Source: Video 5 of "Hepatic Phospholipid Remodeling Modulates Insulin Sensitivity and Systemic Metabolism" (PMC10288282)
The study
The authors delete Lpcat3, an enzyme that puts polyunsaturated fatty acids into membrane phosphatidylcholine, in mouse liver, and test what membrane phospholipid composition does to insulin signalling and metabolism.

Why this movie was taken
It is one of a set comparing labelled insulin on primary hepatocytes from control (floxed, no Cre) and liver-knockout mice, with or without added liposomes. Here control hepatocytes received liposomes containing DPPC (16:0/16:0 PC, a saturated phospholipid; 100 µM, 15 min), then Cy3-labelled insulin (5 nM). Imaging began immediately after the insulin. Single-channel TIRF microscopy, 100x objective, shows label only at or very near the cell surface touching the coverslip; Cy3-insulin is in magenta and individual labelled molecules appear as diffraction-limited spots. Integration time 50 ms; the printed clock runs from 0 to 199 s. A scale bar is drawn but its length is not given. The identification rests on the file's caption; the frames carry no condition label.

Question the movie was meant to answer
How does the Cy3-insulin signal at the surface of DPPC-treated control hepatocytes behave over about 200 s?

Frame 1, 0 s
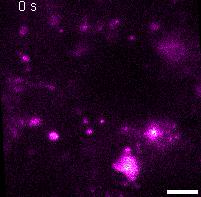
These are primary mouse hepatocytes, seen only in the thin layer of membrane and cytoplasm pressed against the coverslip. Hepatocytes carry abundant insulin receptors, tyrosine kinases that bind insulin outside the cell and signal inside. From other work, occupied receptors can cluster and enter by endocytosis, delivering insulin to endosomes for degradation. These control cells keep Lpcat3, so they can make polyunsaturated phosphatidylcholine. The DPPC liposomes supply a saturated one, which may insert into the membrane, tighten its packing and alter how receptors hold, cluster or internalise insulin. Uptake of DPPC is assumed here, since only Cy3-insulin is labelled.

At clock zero, Cy3-insulin is already at or near the surface, as expected if 5 nM ligand meets high-affinity receptors before the first exposure. The label is very uneven: a few compact spots could be single molecules or small receptor clusters, whereas one large irregular patch and a bright focus with a halo are far too big for single molecules. Those probably hold many insulins, in receptor clusters or near-surface endosomes, although insulin stuck to liposomes or debris, or autofluorescence, could look the same. Dim, diffuse patches may lie deeper in the evanescent field. One frame cannot separate bound from internalised insulin, so persistence, movement and loss will be the evidence.

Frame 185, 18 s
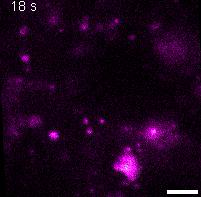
The hepatocytes hold most of their compact Cy3-insulin label in place over these 18 s, while the overall near-surface signal slowly fades. The discrete spots neither wander nor merge. Receptors diffusing freely would probably have shifted noticeably, so this insulin is more likely in confined receptor clusters, docked endosomes or material stuck to the surface. Spots lasting this long without abrupt loss also favour several dyes per spot, although that is not proof.

The fading is gradual and widespread: the haloed focus, the broad diffuse patches and the faint strand all dim in place, whereas the large irregular patch changes little, perhaps because it is near saturation. Simultaneous loss without movement fits bleaching of Cy3 or of hepatocyte autofluorescence better than coordinated endocytosis, though some dissociation or inward movement could contribute. No clear new, lasting spots appear despite insulin in the medium, so any fresh binding does not visibly outpace loss; ligand access beneath the cell may be limited. None of this isolates a DPPC effect.

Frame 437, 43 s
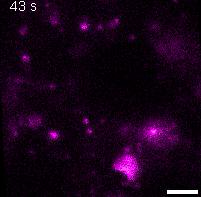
The hepatocytes now show opposite changes at neighbouring Cy3-insulin sites: one existing site gains label while another loses it abruptly. The gaining site, at the end of a short row of spots, strengthens steadily to about 1.5 times its contrast at 18 s and becomes slightly sharper, without moving. Its receptors could be gathering more insulin, or a vesicle could be settling closer to the membrane. Bleaching cannot add signal, and most other sites fade or stay level, so a general focus change is unlikely.

In the group of three neighbouring spots, one holds until about 38 s and then loses roughly three quarters of its signal within about 2 s, at 39 to 40 s, leaving a faint remnant. Its two neighbours remain, and no spot appears alongside that could be the lost one displaced. Endocytic departure, dissociation, or a cluster of only a few dyes bleaching could each do this, so one disappearance does not demonstrate uptake.

The broad diffuse patches keep fading, consistent with bleaching, and the large irregular patch loses about a tenth. No clearly new lasting site appears.

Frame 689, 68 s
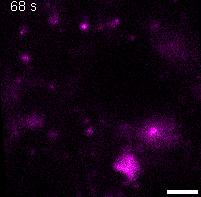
The hepatocytes lose Cy3-insulin from several near-surface sites, one after another, each in a sudden local step. A small site between the large patch and the haloed focus goes at about 45 s, a faint one beside the strengthening spot at about 56 s, and one of the two remaining neighbours drops by more than half at about 59 s. Steps of this kind could be a few dyes bleaching or part of a cluster leaving.

The bright compact site behaves differently. It fades gradually to about 64 s, then loses about two thirds of its remaining signal between 64 and 67 s, leaving a faint, broader blur. Many dyes bleaching independently explain the slow phase but not the collapse, which is not hidden by display saturation because the site is below it by then. Departure of an insulin-carrying vesicle from the evanescent field would fit; a local lift of the membrane, or detachment of stuck insulin, remains possible.

The strengthening site rises slightly further to about 60 s and then levels off. The third neighbour and most other sites persist in place, and no lasting new site appears.

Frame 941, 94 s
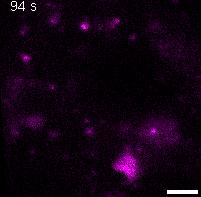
The hepatocytes keep most of their compact Cy3-insulin sites in place, but two diffuse areas lose label suddenly. The broad diffuse patch at the far side drops by about a fifth within 2 s, near 86 to 87 s, across its whole rounded area. At 91 to 92 s the haloed focus follows: its core and the surrounding halo each lose about a third, leaving a small point in a dimmer halo, and this persists to 94 s.

The compact sites elsewhere stay bright through both drops, so a general loss of focus is unlikely, and bleaching of many independent dyes should not speed up like this. Each blurred area may be largely the out-of-focus image of one compact source, such as a vesicle deeper in the cell, that moved away or went dark. A local lift of the membrane is also possible.

Not every change is a loss. One small site beyond the row of spots, fading until now, regains about half of its contrast between 82 and 89 s, too little to call fresh binding. The site that collapsed near 66 s does not recover, which argues against brief blinking. The large patch dims by about an eighth.

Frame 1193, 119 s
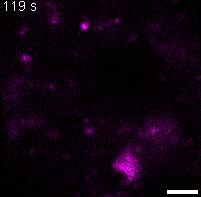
The hepatocytes keep losing Cy3-insulin site by site, while their two brightest compact sites hold in place. The haloed focus never regains its broad core, so its sudden drop was lasting; the remaining point and halo then dim more slowly to 119 s, which fits bleaching of what was left.

Three losses are abrupt. A small diffuse patch, near the compact site that collapsed earlier, loses about a third of its signal within 2 s at about 104 to 105 s. The tail of the elongated site beside the brightest spot vanishes at about 105 s, leaving its point at one end, and the small site beyond it loses more than half at about 113 s. The first two nearly coincide although they lie far apart, but both are rounded, local losses and most spots between them do not change, so a field-wide flicker is unlikely. Endocytic departure, dissociation or a few dyes bleaching could explain the small sites.

The brightest spot has stopped gaining and stays level, whereas the other long-lived one slowly weakens. The large patch loses about a tenth. No lasting new site appears.

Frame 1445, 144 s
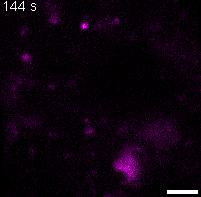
The hepatocytes lose the compact Cy3-insulin point inside the haloed focus, while the diffuse label around it remains. The point holds steady in place from 136 to about 143.5 s and then drops to about a third of its contrast within roughly a second, at 144 s. The focus therefore probably held two pools: a small cluster or vesicle near the membrane, and broader material that may lie deeper or be partly autofluorescence. Because the halo and the sharp spots elsewhere persist, a general loss of focus is unlikely. So abrupt a loss after a level stretch fits departure, dissociation, or the last few dyes going dark, better than continued gradual bleaching of many.

The large patch keeps its outline and fades by another tenth, about the same proportion as in the preceding intervals, but nearly all of this comes before 131 s and it is almost level afterwards. The brightest compact site weakens only slightly, as does the other long-lived one, and both remain immobile. No lasting new site appears, so net loss continues.

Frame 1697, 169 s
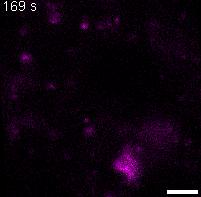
The hepatocytes' brightest compact Cy3-insulin site loses about half its label in one step at about 167 s, within roughly half a second, and stays at the lower level to 169 s. The remaining spot keeps the same position, and its neighbours do not change, so this is a local event. A site that had held for most of the recording and then halves at once behaves as if it contained two comparable parts: one cluster or vesicle of an overlapping pair may have left, dissociated or gone dark. Many independent dyes bleaching would not do this.

Elsewhere the near-surface pool changes slowly. The compact point does not return to the haloed focus, so its loss at 144 s was lasting and not a brief blink. The large patch is level, losing only a few per cent.

One small spot becomes distinct at the edge of the large patch from about 148 s and persists to 169 s. Faint label was already there, but the signal itself rises by about a fifth, so fading of its surroundings does not fully account for it. Some insulin may be accumulating at this older site, or a vesicle approaching; the gain is small.

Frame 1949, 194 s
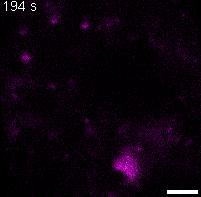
The hepatocytes lose label from two more compact Cy3-insulin sites, while the rest of the near-surface pool is nearly steady. The larger of the two surviving neighbours from the original group of three drops by almost half in about 2 s, near 173 s, and is a faint smudge at 194 s. Its smaller partner flickers but remains, so this loss is local. The point left at the end of the elongated site, beside the brightest spot, also halves at about 192 s. Bleaching of a few dyes, dissociation or inward movement could each produce these steps.

The broad halo fades further without its compact point returning, and a weak spot within it, present throughout these 25 s, becomes easier to see as the halo dims. It is more likely an older site than new binding. The spot at the large patch's edge also persists.

The brightest compact site stays near its halved level, and the other long-lived one holds, both without moving. The large patch does not fade at all, so whatever bleaches there has largely gone, or its label is being replaced. Endocytosis may contribute to the losses, but the movie cannot separate it from bleaching.

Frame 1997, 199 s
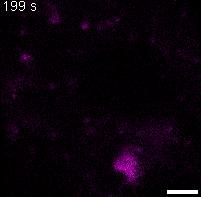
The hepatocytes end the recording with their remaining Cy3-insulin sites still in place and no clear loss or arrival over these 5 s. The two long-lived compact sites look softer at 199 s, but a similar change occurs at other sites and resembles the flicker between time points, so it is not evidence of uptake. The large patch keeps its outline, and the weak spot inside the fading halo is still there.

Over about 200 s, then, the near-surface signal falls to under a third of its starting display level, with diffuse label fading early and fast, and compact sites lost one by one in sudden steps without visible sideways movement. In Fao hepatoma cells, insulin receptors internalise with a half-time of about 10.5 min (PMC2695004). The early, widespread fading here is much faster, which favours bleaching as its main cause, although primary hepatocytes may differ. The step losses are better candidates for departure from the surface, but a few dyes going dark would look the same. Whether DPPC slows or prevents uptake needs comparison with untreated cells and a bleaching control.

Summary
Hepatocytes sense insulin through surface receptor tyrosine kinases. In other work, occupied receptors can cluster and enter by endocytosis, and membrane phospholipids such as DPPC may influence this. Here only Cy3-insulin near the coverslip-facing surface is visible. Label is already present at 0 s, in compact sites, a haloed focus, diffuse areas and one large irregular patch. Compact sites stay essentially in place, suggesting confined clusters, docked vesicles or stuck insulin.

Near-surface label then declines in two ways. Diffuse label fades early and widely, probably largely by bleaching. Sites also lose label in sudden, local steps of about half a second to 3 s: small sites at about 40, 45, 56, 59 and 113 s, a bright compact site at 64 to 67 s, the haloed focus at 91 to 92 s and its central point at 144 s. Diffuse areas step down too, at about 87 and 104 s. One compact site instead gains label until about 60 s, holds, and halves at 167 s. The large patch loses half its signal by about 140 s, then stays level.

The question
The movie answers this partly. On these DPPC-treated control hepatocytes, near-surface Cy3-insulin shows net loss: the whole-field signal falls to under a third of its starting display level. Of 30 compact sites bright enough to follow, the median one keeps about a fifth of its contrast at 195 s, and three keep more than half. A few existing sites brighten, but no clearly new lasting site replaces those lost.

In the paper's movie of control hepatocytes without liposomes, 18 sites followed the same way also keep about a fifth. These single fields therefore show no obvious DPPC effect on how much label remains; a small effect would be missed. The movie does not show why label is lost: endocytosis, dissociation and bleaching remain possible, and display scaling limits intensity readings.

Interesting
1. One existing site nearly doubles its contrast over the first 60 s while most label fades, then loses half in one step at 167 s. Its receptors may recruit more insulin, or a vesicle may approach the membrane and later leave. Both changes are clear, the cause uncertain. Test with labelled receptor, a focus lock and uncompressed intensity traces.

2. A bright compact site fades slowly, then collapses at 64 to 67 s and does not recover, while a neighbour persists. This could be vesicle departure; confidence is high for the loss, low for endocytosis. Test by co-imaging clathrin or dynamin, blocking dynamin, and alternating TIRF with deeper illumination to follow insulin inward.

3. The large patch keeps nearly the same outline for 199 s, fading by half and then levelling off. It could be a long-lived receptor-rich area whose label is replaced, insulin held on liposomes or debris, or a stable autofluorescent core. Its persistence is clear, its identity unknown. Test with imaging before insulin, labelled liposomes, and competition with excess unlabelled insulin, which should remove receptor-specific label.

